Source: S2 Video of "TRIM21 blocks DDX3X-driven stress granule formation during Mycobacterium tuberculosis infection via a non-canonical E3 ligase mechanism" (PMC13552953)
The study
The authors ask how the host protein TRIM21 affects tuberculosis infection in macrophages and mice, and whether it acts on the RNA helicase DDX3X and on stress granules. Some tests of protein behaviour use uninfected human 293T cells that overexpress tagged proteins.

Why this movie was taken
It is a fluorescence recovery after photobleaching (FRAP) test of DDX3X-mCherry (red) in what the authors call droplets. It appears to be the condition without added TRIM21 (the text mentions an empty vector; the caption does not), to be compared with another movie of cells also given TRIM21. A circular region is bleached with a strong laser and then filmed over time on a confocal microscope (63x oil objective, 561 nm). Single panel. Circles 1 and 2 are not explained; 1 is presumably the bleached region and 2, outside the cell, the background. No clock or scale bar is visible in the frames supplied; frame interval and duration are not stated.

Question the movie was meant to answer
After bleaching, what happens to DDX3X-mCherry fluorescence in the marked region, how much does it change and how fast?

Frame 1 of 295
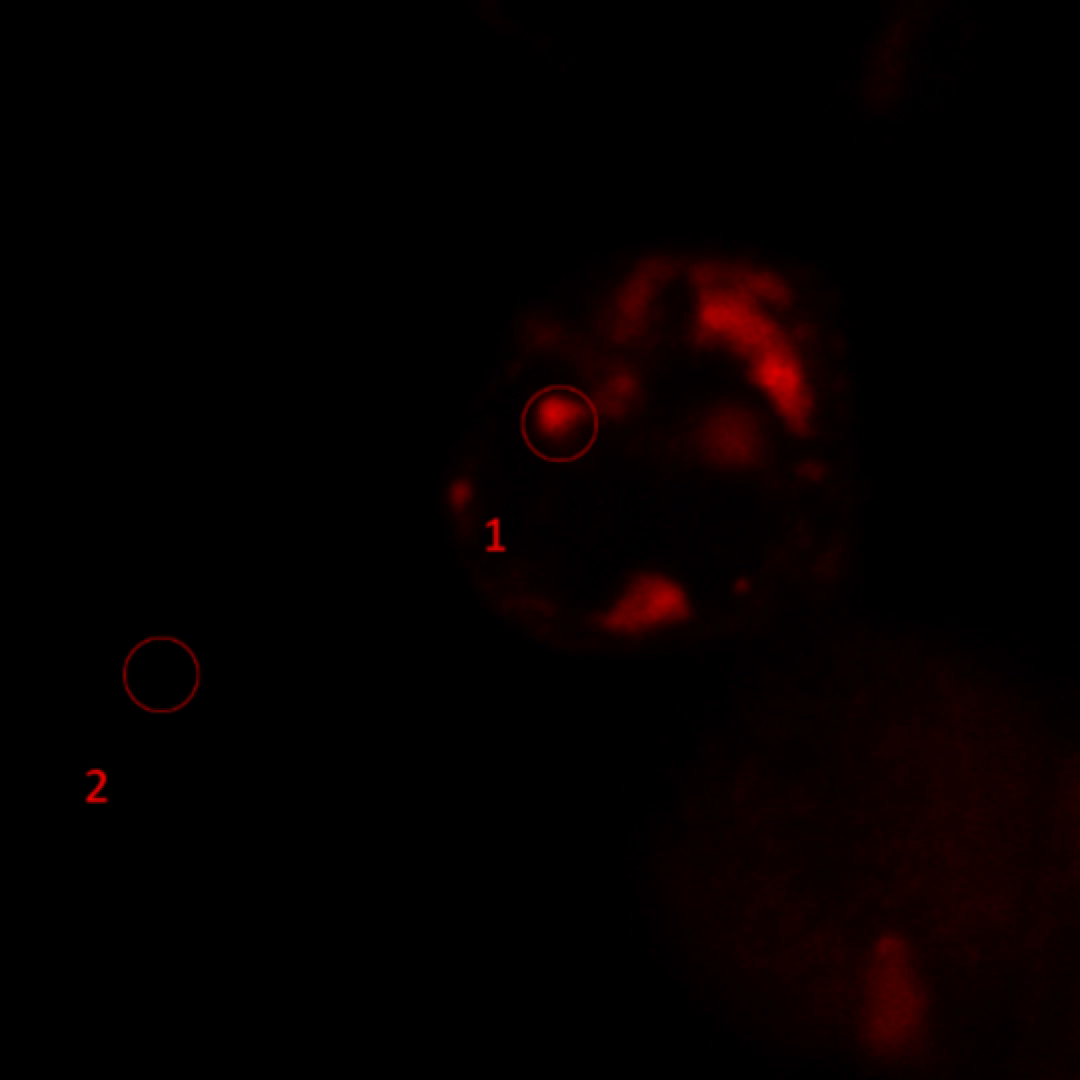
DDX3X is an ATP-dependent DEAD-box RNA helicase that shuttles between a dispersed pool and RNA-protein condensates. Work elsewhere shows that its disordered N-terminal tail and RNA binding drive this condensation, and that it joins stress granules. Here DDX3X-mCherry reports where the overexpressed protein sits, probably in an uninfected 293T cell. Without a stress-granule marker, the bodies cannot be called true stress granules.

The target cell has concentrated most of its visible DDX3X into separate bodies around a dark interior, which may be the nucleus: a compact, roughly round one in circle 1, a large curved mass along one side, a wedge at the opposite edge and small puncta. Little signal lies between them, so the dilute pool looks small. The larger bodies are irregular rather than spherical, which hints at gel-like or aggregated material, or protein packed between organelles; shape alone cannot decide. A neighbouring cell keeps a faint, diffuse pool plus one elongated body, so partitioning varies between cells.

The circled body is still bright, consistent with the pre-bleach state. Bleaching will destroy its mCherry fluorescence without removing the protein; any return must then come from unbleached DDX3X exchanging in. Fast, full return would indicate mobile protein, while little return would indicate tight binding or a scarce supply.

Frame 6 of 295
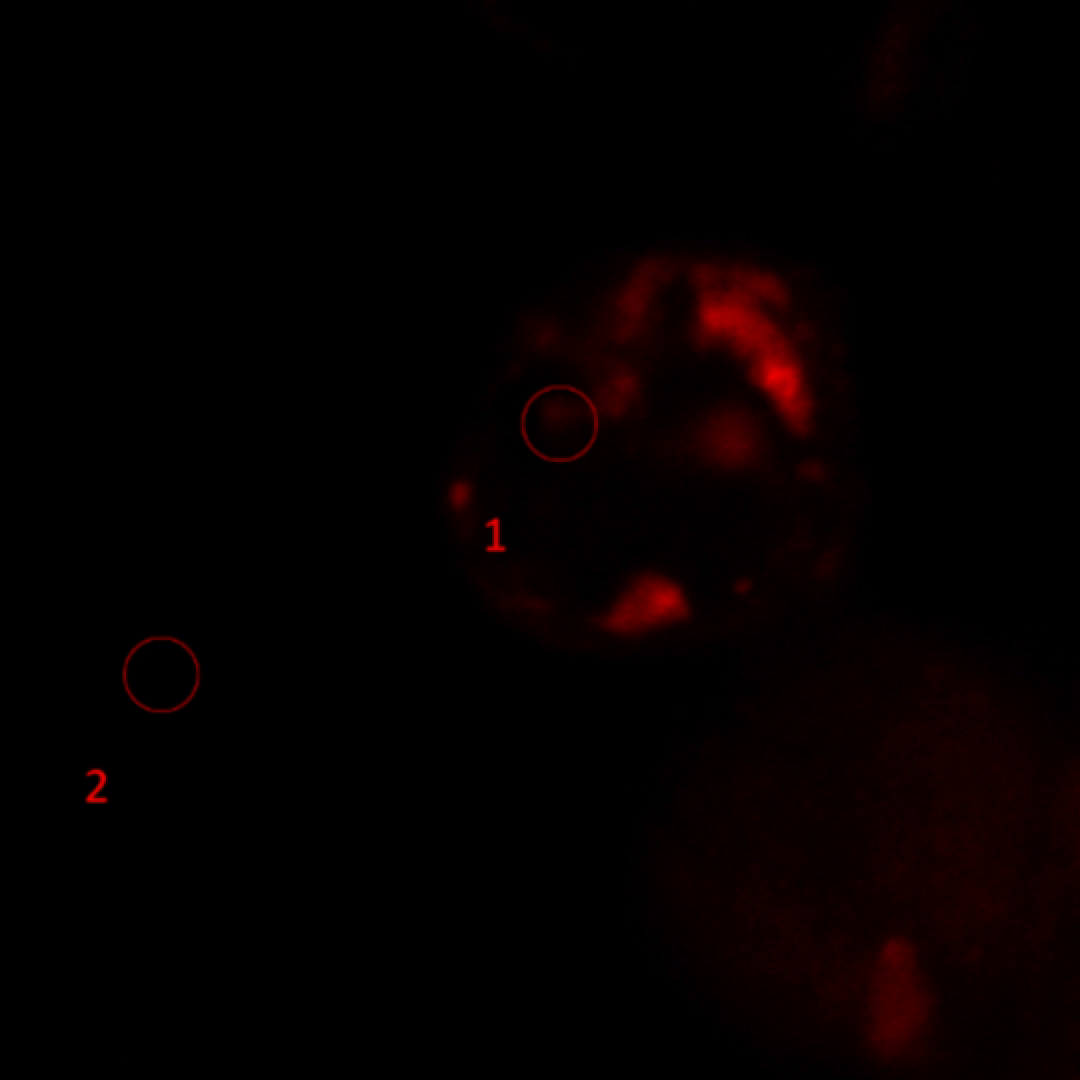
The laser has now destroyed about four fifths of the mCherry fluorescence in the circled DDX3X body, presumably leaving the protein itself in place but mostly invisible. The loss falls entirely between frames 5 and 6, too abrupt for gradual dissolution. Frames 1 to 5 are one held image, so there is only a single pre-bleach reading and no baseline trend. The curved mass and the opposite wedge keep their brightness, while the small body just outside the circle loses at most a few percent, perhaps at the bleach's fringe. The loss is therefore local.

Because the circle encloses nearly the whole visible body, mixing within it can restore little signal. Recovery will mainly report unbleached DDX3X entering from the surroundings, where the dilute pool looks sparse, so slow return could reflect limited supply as well as tight binding. The bleach removed only about 6% of the cell's in-plane DDX3X signal. If most of the rest can exchange, loss from the pool should cap recovery only slightly.

The residual glow probably comes from mCherry that escaped bleaching, including above or below the focal plane; very fast exchange before frame 6 could also contribute. This frame is the baseline for recovery.

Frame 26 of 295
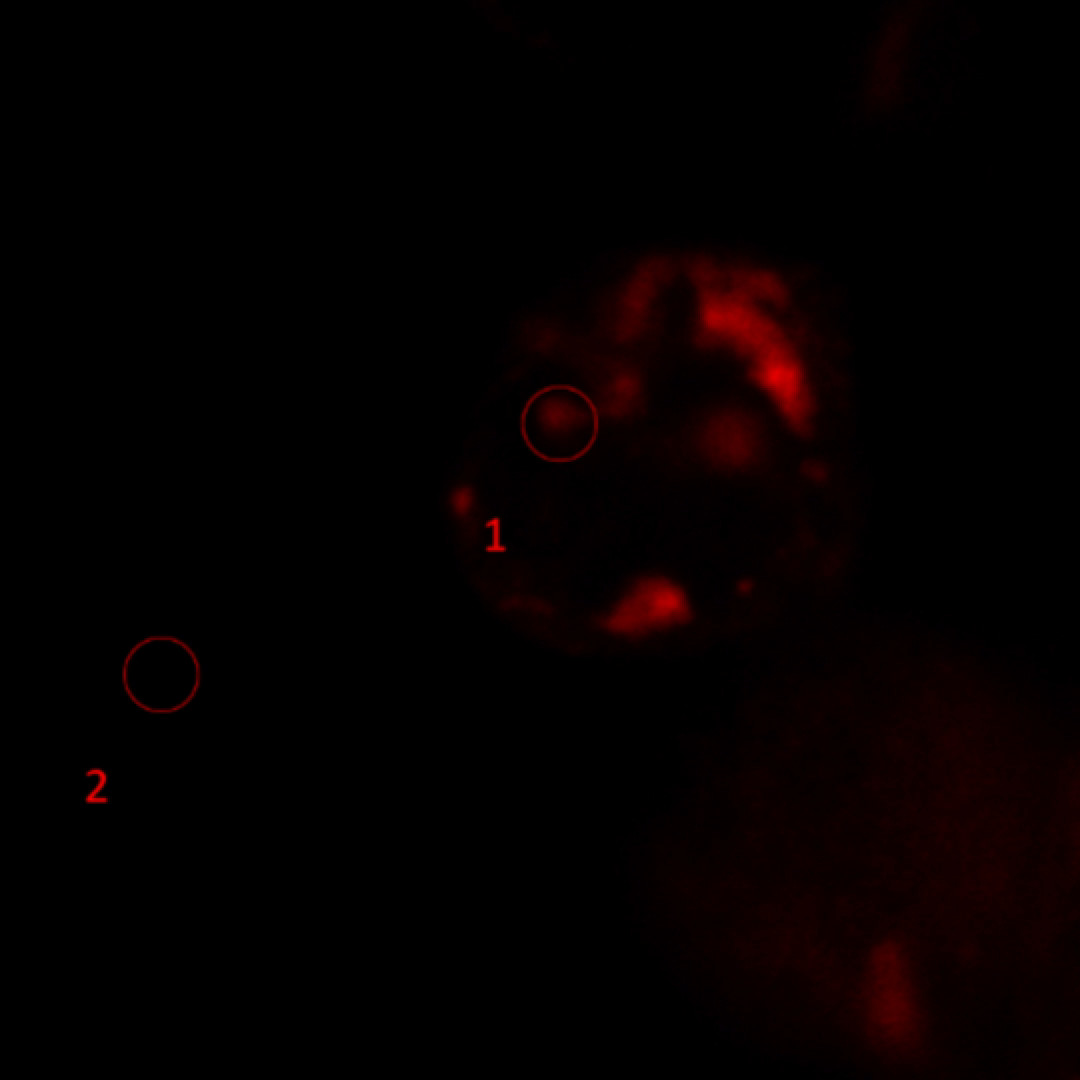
Unbleached DDX3X is probably now entering the bleached body, so this condensate appears to exchange protein with its surroundings. The circled body climbs steadily from a faint smudge at frame 6 to a clear spot by frame 26, regaining about a quarter of the fluorescence it lost and slightly outshining the small body beside it. It remains well below its pre-bleach level.

The signal returns at the original site and in the original teardrop form, tapering toward the small neighbour, which suggests that the bleached scaffold persisted and that incoming DDX3X replaces darkened molecules at existing binding sites, rather than a new body forming. Both halves of the body brighten together, so no one-sided inflow from the neighbour shows.

The curved mass and the wedge show no clear dimming, so the source is probably the sparse cytoplasmic pool, perhaps refilled by small losses from many bodies. That pool is therefore not too scarce to support exchange, though it may still limit the rate. Focus drift is unlikely because the other bodies hold steady, but some mCherry may be recovering spontaneously from a reversible dark state.

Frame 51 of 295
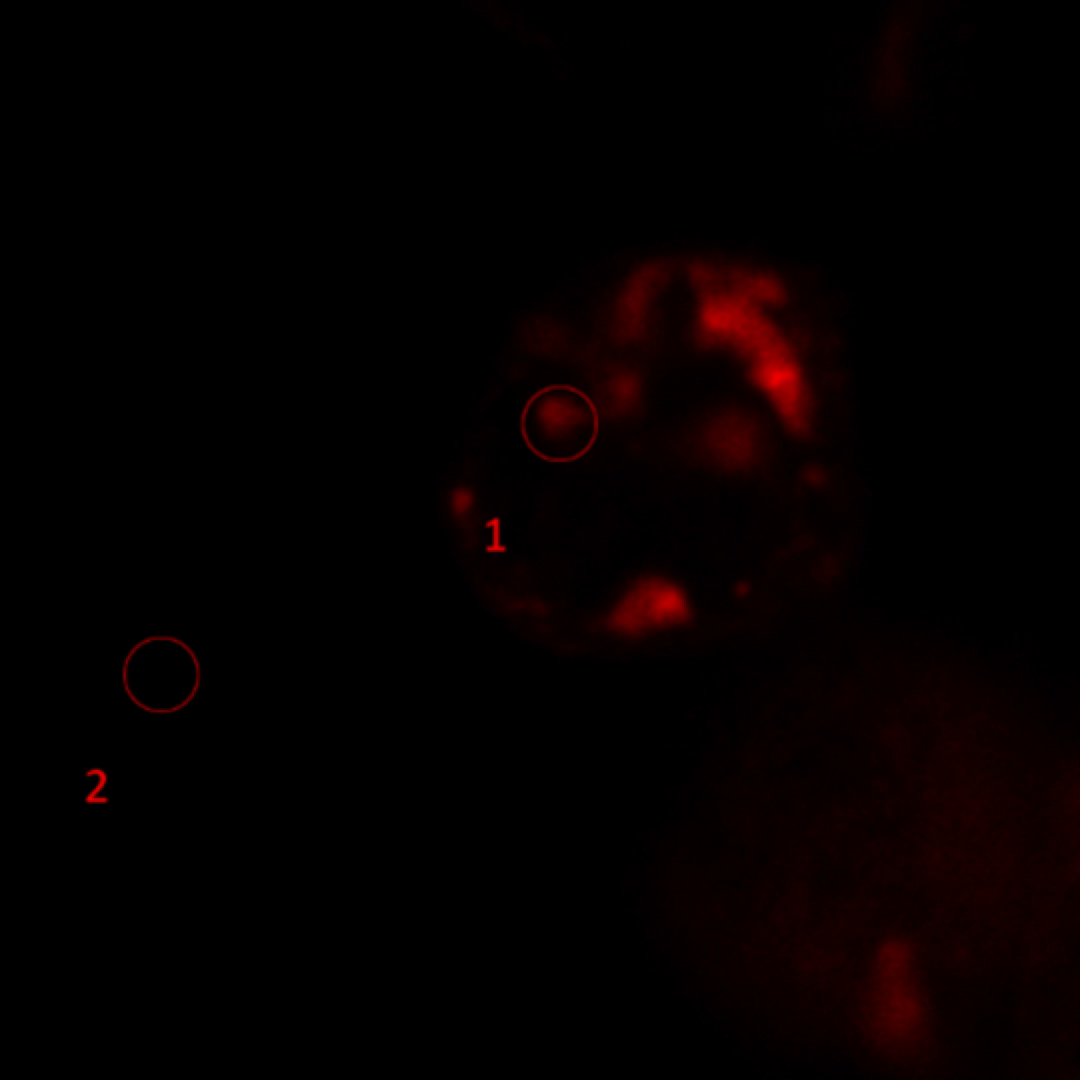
DDX3X exchange into the bleached body continues but is slowing: the circled spot goes from about a quarter to about 40% of its lost fluorescence between frames 26 and 51, roughly half the rate of the preceding twenty frames. It now outshines the small body beside it, yet remains far dimmer than before bleaching. A decelerating curve is expected as darkened molecules are replaced, because each departure increasingly swaps one fluorescent DDX3X for another.

The remaining shortfall is still shrinking, so it mostly reflects exchange not yet completed; how much belongs to a slower, tightly bound fraction, perhaps held by RNA or aggregation, cannot be told yet. Fluorescent DDX3X lost in the bleach was too small a share of the visible total to explain a gap this large, unless most of the rest is locked away.

The body stays in place, with no visible fusion with its neighbour, so molecules probably turn over within a stable structure. The small neighbour and the larger assemblies show no clear dimming, and the round interior body at most a few percent, so no single donor body stands out. Without a frame interval, the rate cannot be converted into a half-time in seconds.

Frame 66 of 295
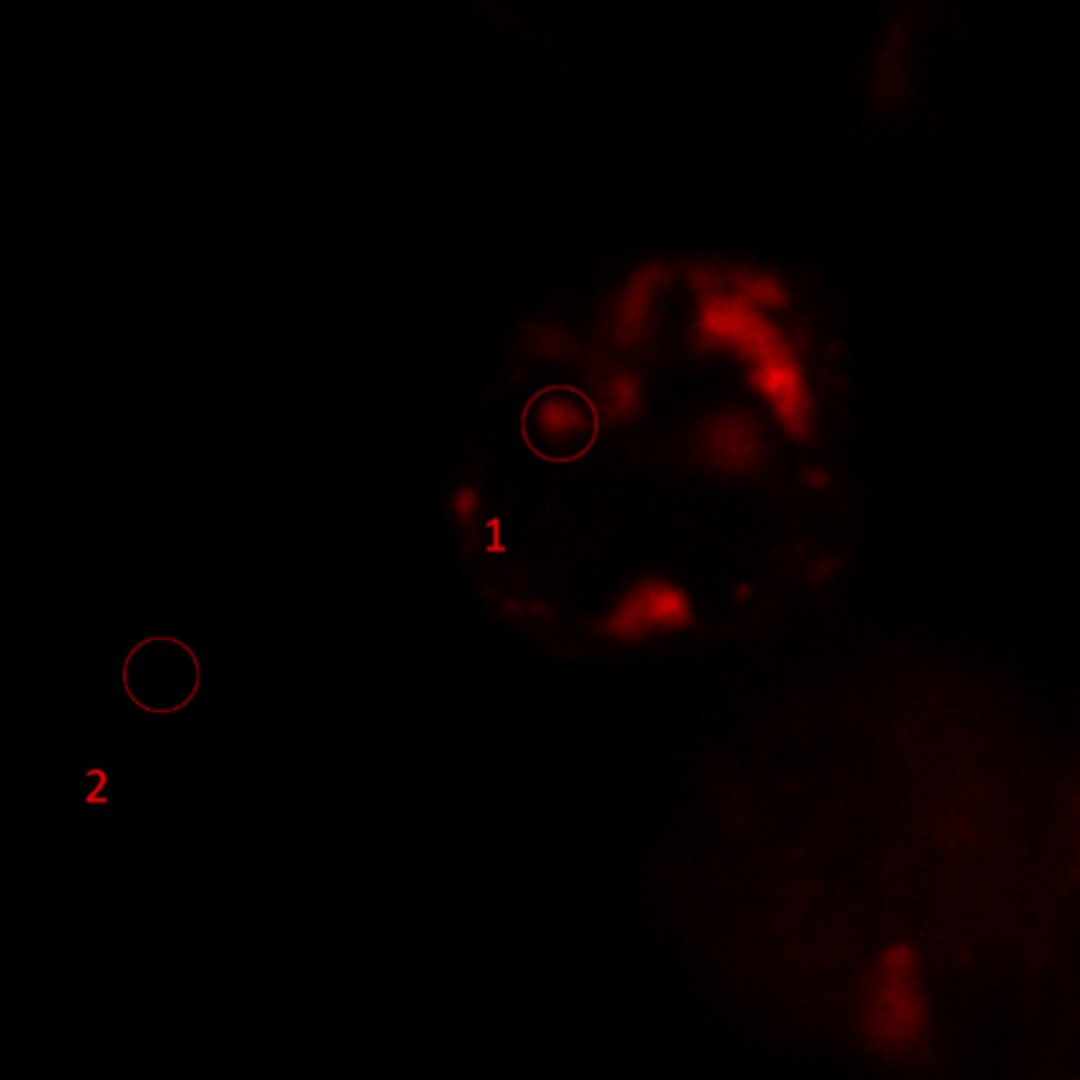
DDX3X keeps returning to the bleached body at a slower pace: the circled spot rises from about 40% to 46% of its lost fluorescence between frames 51 and 66. The gain is small over so few frames, but it continues the decelerating curve rather than ending it, so replacement of darkened molecules is not yet balanced. The part still dark therefore includes DDX3X that simply has not exchanged so far, as well as any held tightly.

The small neighbouring body, the curved mass and the wedge show no dimming, so neither a drain from them nor imaging bleaching is apparent. The small neighbour instead looks a little more sharply defined, probably from a slight change in focus.

The curved mass and wedge keep their irregular outlines, with no visible rounding or fusion. DDX3X can therefore be mobile in one body while larger assemblies in the same cell hold their shape. That would fit a viscous or gel-like network, or confinement by organelles, but those larger bodies were not bleached, so their own exchange is untested.

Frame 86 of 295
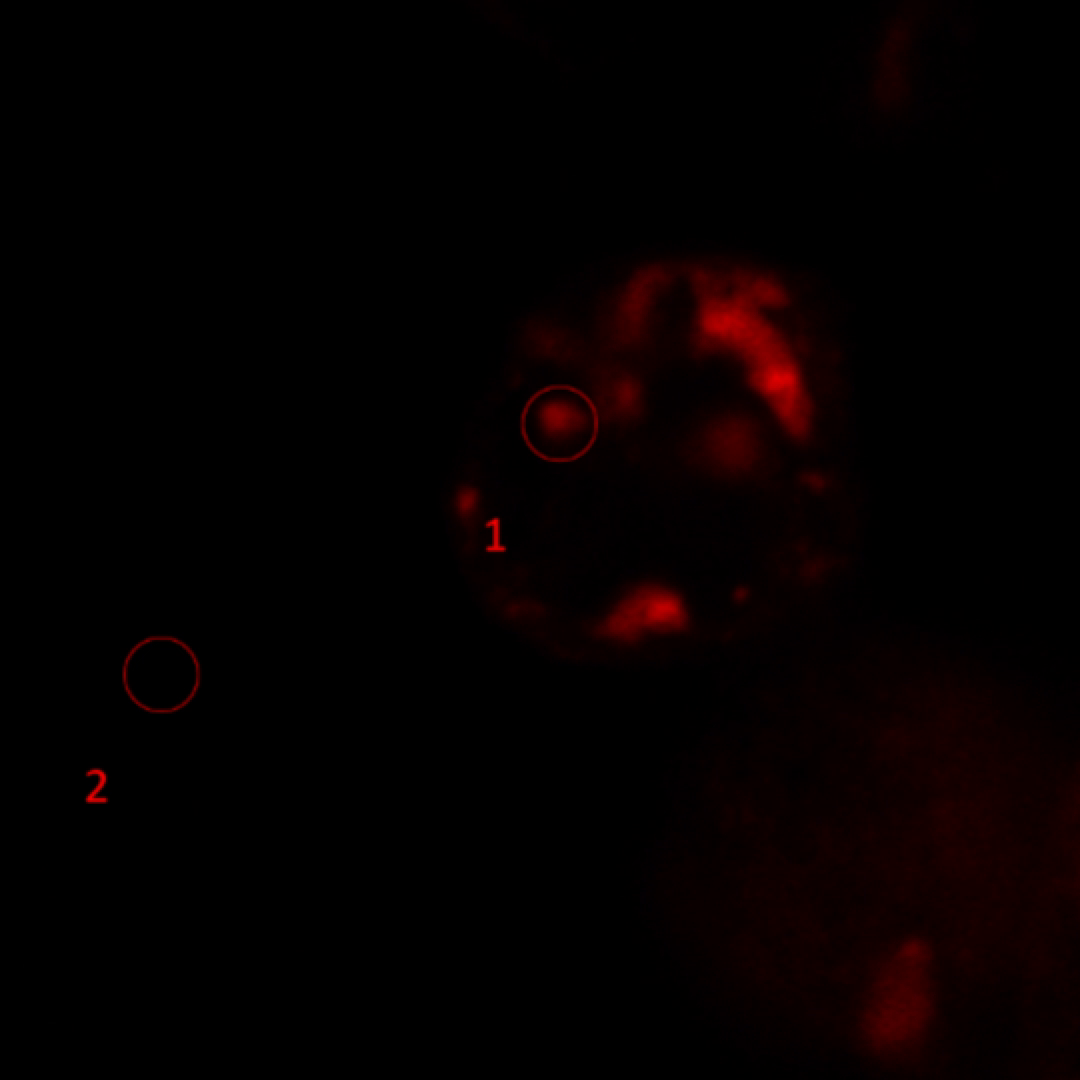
DDX3X exchange into the bleached body continues: between frames 66 and 86 the circled spot gains about as much as it did over the previous fifteen frames, and about half of the bleached fluorescence has now returned. It keeps its teardrop form and remains dimmer than before the bleach. The slowing but persistent rise fits either a slowly exchanging fraction of DDX3X or entry limited by a sparse dilute pool. The unbleached assemblies show no matching dimming that would suggest imaging bleaching is masking further recovery, and no matching brightening that would suggest a focus effect.

The elongated DDX3X body in the neighbouring cell gradually changes outline, its narrow tip leaning sideways and its upper part broadening, while the wedge in the target cell shifts and flattens slightly. Neither rounds up. These assemblies are therefore not entirely rigid. Probably moving organelles or cytoskeleton push them, though a slight shift in the optical section could contribute.

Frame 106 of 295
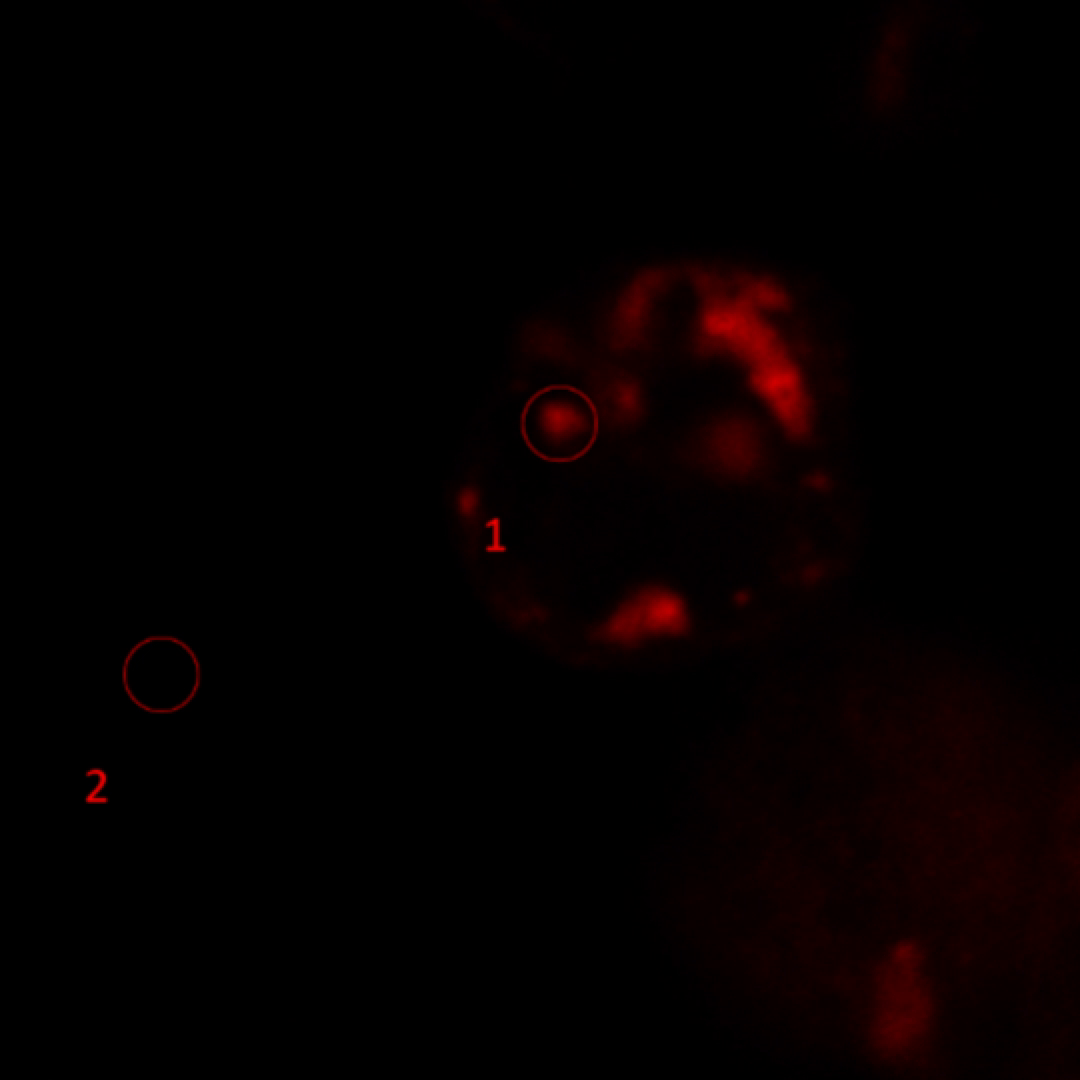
DDX3X continues to enter the bleached body: the circled spot rises from about 51% to 57% of its lost fluorescence between frames 86 and 106, nearly the same pace as over the previous twenty frames. A slow rise persisting well after the early one is what a second, slowly exchanging DDX3X population would give. Delivery through a sparse cytoplasmic pool would look similar, because the body can refill only as fast as unbleached protein arrives.

The curved mass becomes slightly dimmer at its brightest part, but the wedge and the small neighbouring body are not clearly so. The circled gain therefore does not come from a general brightening of the image, and there is little support for cell-wide imaging bleaching.

The neighbouring cell's elongated body keeps deforming slightly, its tip shifting back and its base narrowing, again without rounding up. Such back-and-forth change fits passive jostling by the surrounding cytoplasm, or small focus shifts, better than the steady relaxation of a liquid under surface tension.

